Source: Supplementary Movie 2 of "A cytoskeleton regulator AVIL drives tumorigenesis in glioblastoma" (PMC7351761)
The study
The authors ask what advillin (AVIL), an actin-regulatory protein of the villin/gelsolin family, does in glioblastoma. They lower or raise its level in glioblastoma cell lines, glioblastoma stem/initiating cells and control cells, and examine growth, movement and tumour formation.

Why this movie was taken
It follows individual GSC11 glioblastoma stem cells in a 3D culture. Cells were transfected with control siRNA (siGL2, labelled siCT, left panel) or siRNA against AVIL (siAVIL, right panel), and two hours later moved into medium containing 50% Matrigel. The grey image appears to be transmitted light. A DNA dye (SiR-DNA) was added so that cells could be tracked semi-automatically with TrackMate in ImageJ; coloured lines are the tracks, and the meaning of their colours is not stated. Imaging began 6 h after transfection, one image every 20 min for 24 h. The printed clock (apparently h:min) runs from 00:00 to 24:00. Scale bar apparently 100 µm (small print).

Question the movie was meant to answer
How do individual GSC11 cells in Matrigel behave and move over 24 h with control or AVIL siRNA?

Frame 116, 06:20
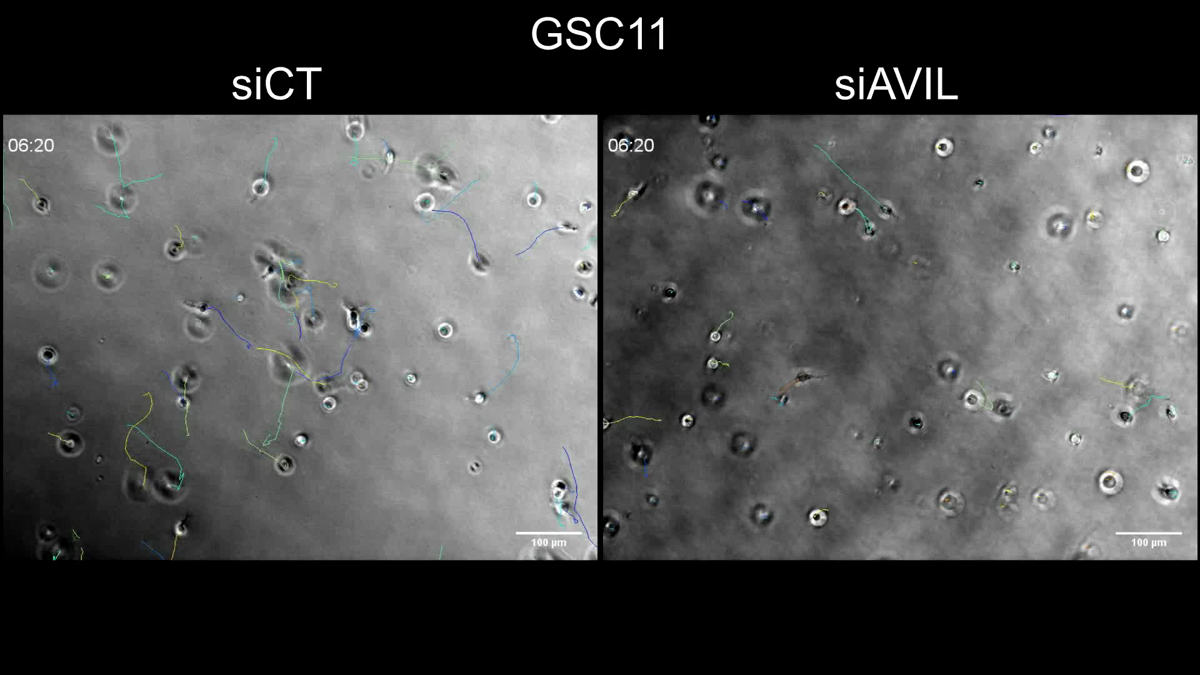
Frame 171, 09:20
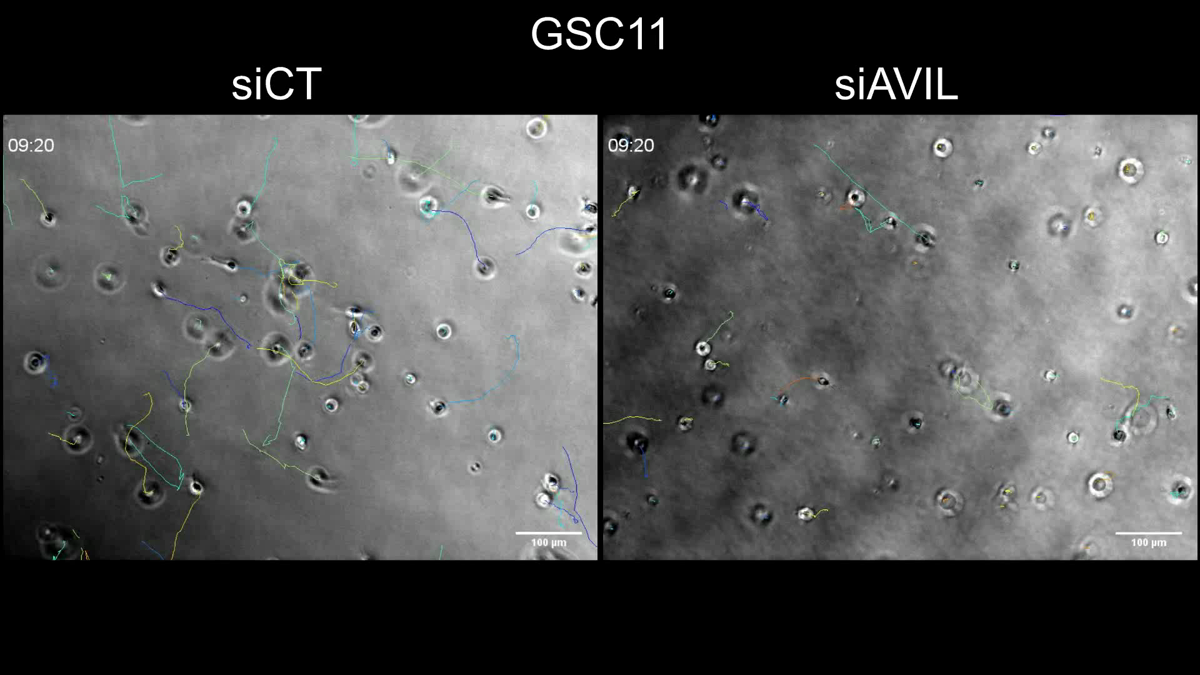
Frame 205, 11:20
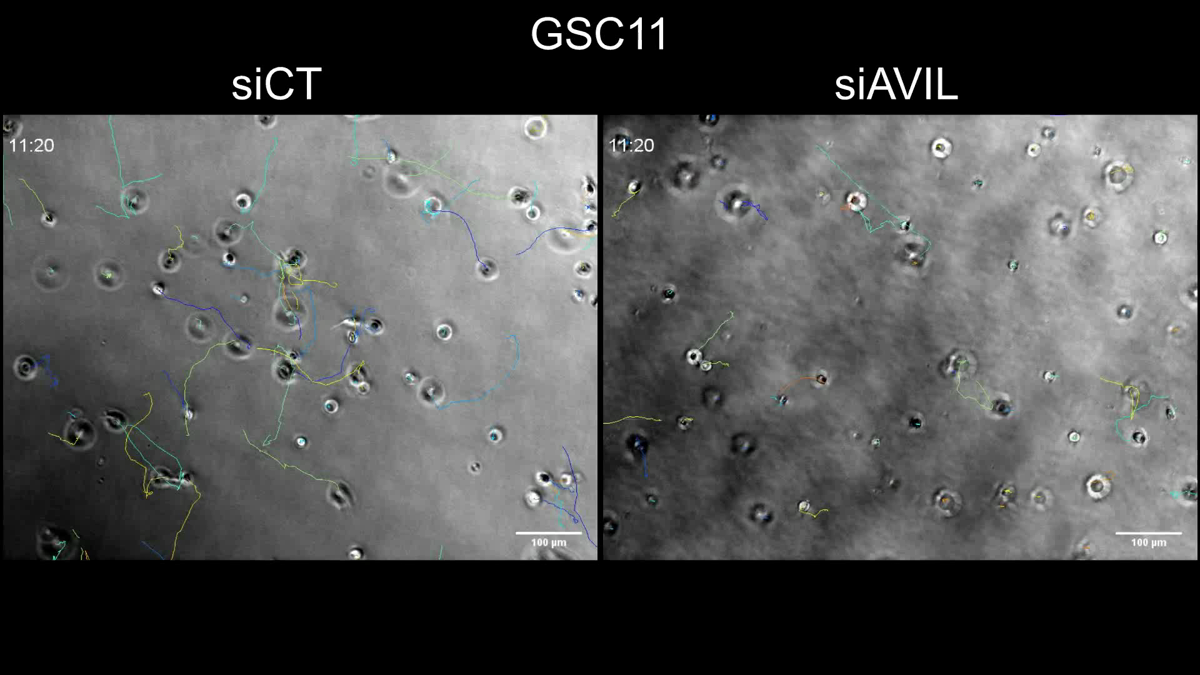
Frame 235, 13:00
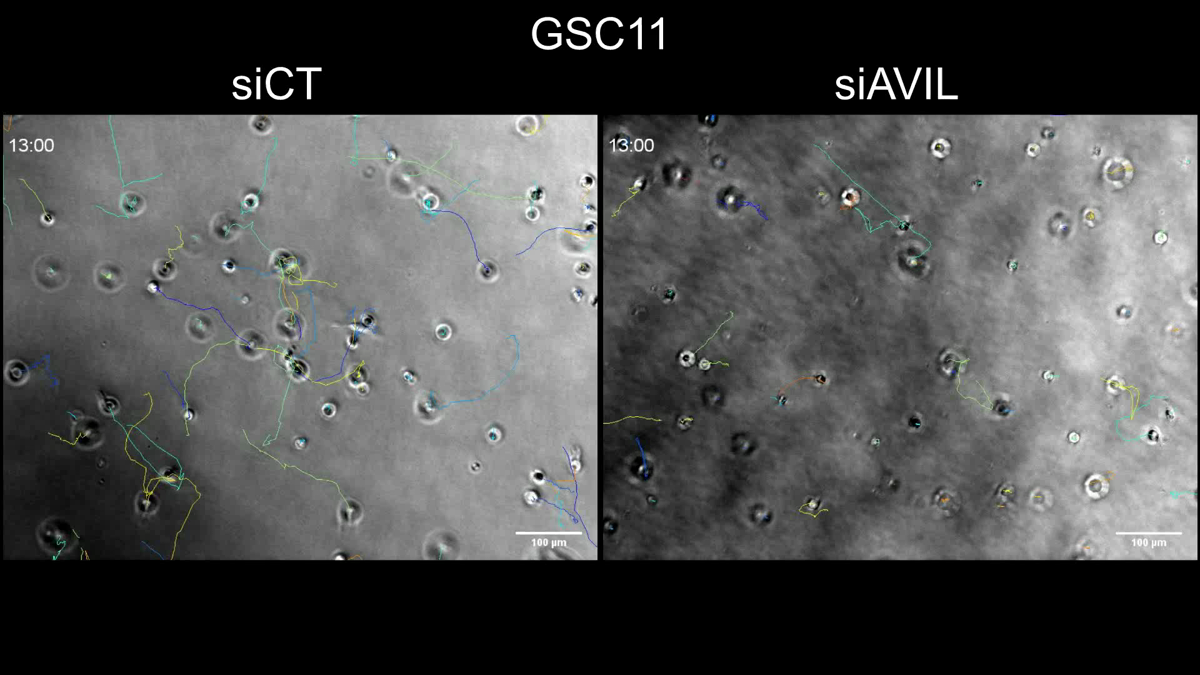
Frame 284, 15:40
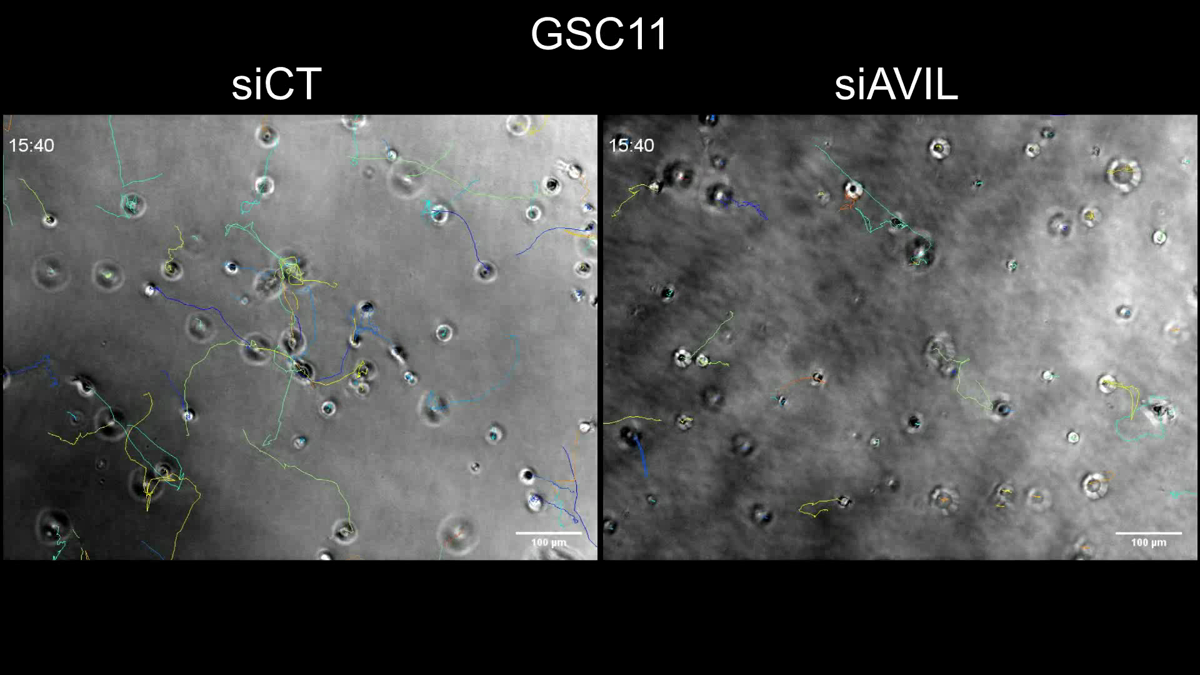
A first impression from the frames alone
Two neighbouring siAVIL cells make long excursions and come back close to where they started. Seen: the ring-like cell drifts toward the pair from about 00:40, loses its sharp ring by about 05:20, and is furthest and most blurred at about 09:20. It then comes back almost along its own path, is within roughly 15 µm of its starting place by 13:40-15:40 with its sharp ring restored, and stays there. A cell from the touching pair travels out along another path, and its track returns to nearly its old place beside its partner by about 16:20. Inference: the regained sharp ring suggests the first cell also returned to its original depth, so this is more than a sideways reversal. A soft cavity left at embedding, loosened channels in the gel, or elastic recoil of strained gel could each bring cells home. The notes describe the reversals but not this near-restoration of the starting arrangement.

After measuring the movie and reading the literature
Round tumour cell moves out, then returns home
In a soft gel, one smooth round glioblastoma cell moved about 84 µm as a neighbouring cell came near and wandered past, then came back within about five hours to within roughly 4-11 µm of where it began and stayed there; why it returned was not tested.

The tests that would settle the cause could not be run: there is no depth stack, gel label or intervention, and this is one event. What follows separates what is seen from what is guessed.

Of the two cells named, one returns and one does not. The ring-like cell (A) leaves at once, travels 84 µm by 09:40, is back within 4-8 µm by 14:00-14:40, and stays within about 11 µm until 24:00. It is one of about 15 mobile siAVIL tracks, counted by eye. Its return follows its own bent route, 4 µm away on average. Its sharp ring is lost and regained while static neighbours keep their contrast, so it probably changed depth and came back. The dark cell (B) runs a loop, passes within 2 µm of its old place at 17:00, and moves on to about 30 µm.

What the first reader missed is that the two trips look linked. For three hours A moves almost straight at B, and B towards A, at equal speed. B slides past; from 07:00 to 09:40 A partly follows it; A reverses after their second close approach. A is round and smooth when in focus and nearly still after 14:40. Its return is fastest at the start. A strand seems to join A's side to B until 10:00 and not at 10:20. I favour, at about 35%, a passive cell coupled to B and relaxing on release.

Much speaks against it. A turns back when B is close, not when the gap is widest. Between 3 and 7 h it hardly follows B. B's mean speed is much the same before and after release. A speck beside the route barely moves, so any spring must be local, though one small neighbour creeps about 20 µm. A retraces an L instead of cutting the corner, and a control-siRNA cell retraces its own path by active crawling. So active return along a loosened path is almost as likely (33%), and nothing here ties the event to AVIL loss. A is blurred mid-journey, and the strand may be an optical edge. The chance estimate (0.04% per track) overstates the rarity.

Fig. 4e draws both tracks; the paper plots only mean speed and says silenced cells hardly moved. The nearest known result is tumour cells pulling aggregates together in Matrigel (PMC4366230). Stretch and recoil (PMC6414652) and self-guided reversal (PMC8257581) are also known. What would be left as new is a single cell carried out by a neighbour and back at its start, which this movie suggests but does not show.

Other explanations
1. Active reversal along a ready-made path (own track, loosened gel or cavity), about 33%. For: 4 µm mean retracing of a bent path; a siCT cell does it actively; no bulk gel motion. Against: no protrusion in A's sharp frames; motion aimed at B at first; still for the last 9 h. Untested: no gel label.

2. A attracted to B, then repelled or losing the cue, about 18%. For: mutual approach at equal speed; reversal at close approach, which fits repulsion. Against: does not predict return to the start or the restored focus.

3. Bulk elastic recoil of strained gel, about 4%. Against: speck nearly still; the pair's other cell shifts a few pixels early (as B leaves) and is then steady through A's pull and return. Small cell D does creep about 13 px (20 µm) left, mostly 02:40-12:00 and partly while A was still going the other way, so the field is not wholly static.

4. Identity swap, focus or drift artefact, about 5%. Against: the ring fades and recovers gradually in place; only one object leaves and returns; controls stay sharp. The DNA channel is not visible, so a swap is not excluded.

5. Chance reversal picked from many tracks, about 5%. Unlikely by the shuffled-turn null, which is generous to the finding.

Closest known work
NEAREST: PMC4366230 (opened at keyword passages). Tumorigenic cells, including a line its authors say derives from U87 glioblastoma, in 3D Matrigel: 'facilitator' and 'probe' cells contact, contract and pull aggregates together. Same: one tumour cell pulling another body through Matrigel. Differs: aggregates, after >100 h, ending in coalescence. Left as new, if towing is right: a single cell displaced and then back at its start.

- PMC6414652 (opened at passages): cells stretch fibre matrices, adhesion fails, recoil slings the cell forward. Same: stretch then sudden release. Differs: own forward motion, synthetic fibres, no neighbour, no return.
- PMC8257581 (opened at passages): MDCK cells on fibronectin lines reverse into ground they visited. Same: self-retracing; if rival 1 is right this is the nearest. Differs: 1D lines, no neighbour, no depth change.
- PMC8678614 (opened at passages): Matrigel transmits collective pulling of breast cancer cells; no return in the passages read.
- PMC9110550 (not opened, listing): collagen channels, relevant to rival 1.

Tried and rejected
- Track tips by newly coloured pixels: noisy on the overlapping return, used only as a check. 
- First speck tracking started in the wrong place and latched on to B; redone (one outlying sample at 07:00, minimum score 0.41). 
- Automatic ring tracking of A at 12:00-13:40 was pulled by overlay colours; hand readings used. 
- Template tracking failed for ringC (minimum 0.11), r1095 (0.06), 1012 (0.23); not used. 
- Bulk gel recoil: disfavoured by the nearly still speck. 
- Both cells returning home: rejected for B. 
- My earlier wording that all neighbours hardly move was too strong: small D creeps about 20 µm. 
- Not done: base rate of retracing over all siCT tracks (overlap), count of close encounters, pair-shuffled null, rival fits to the return curve.

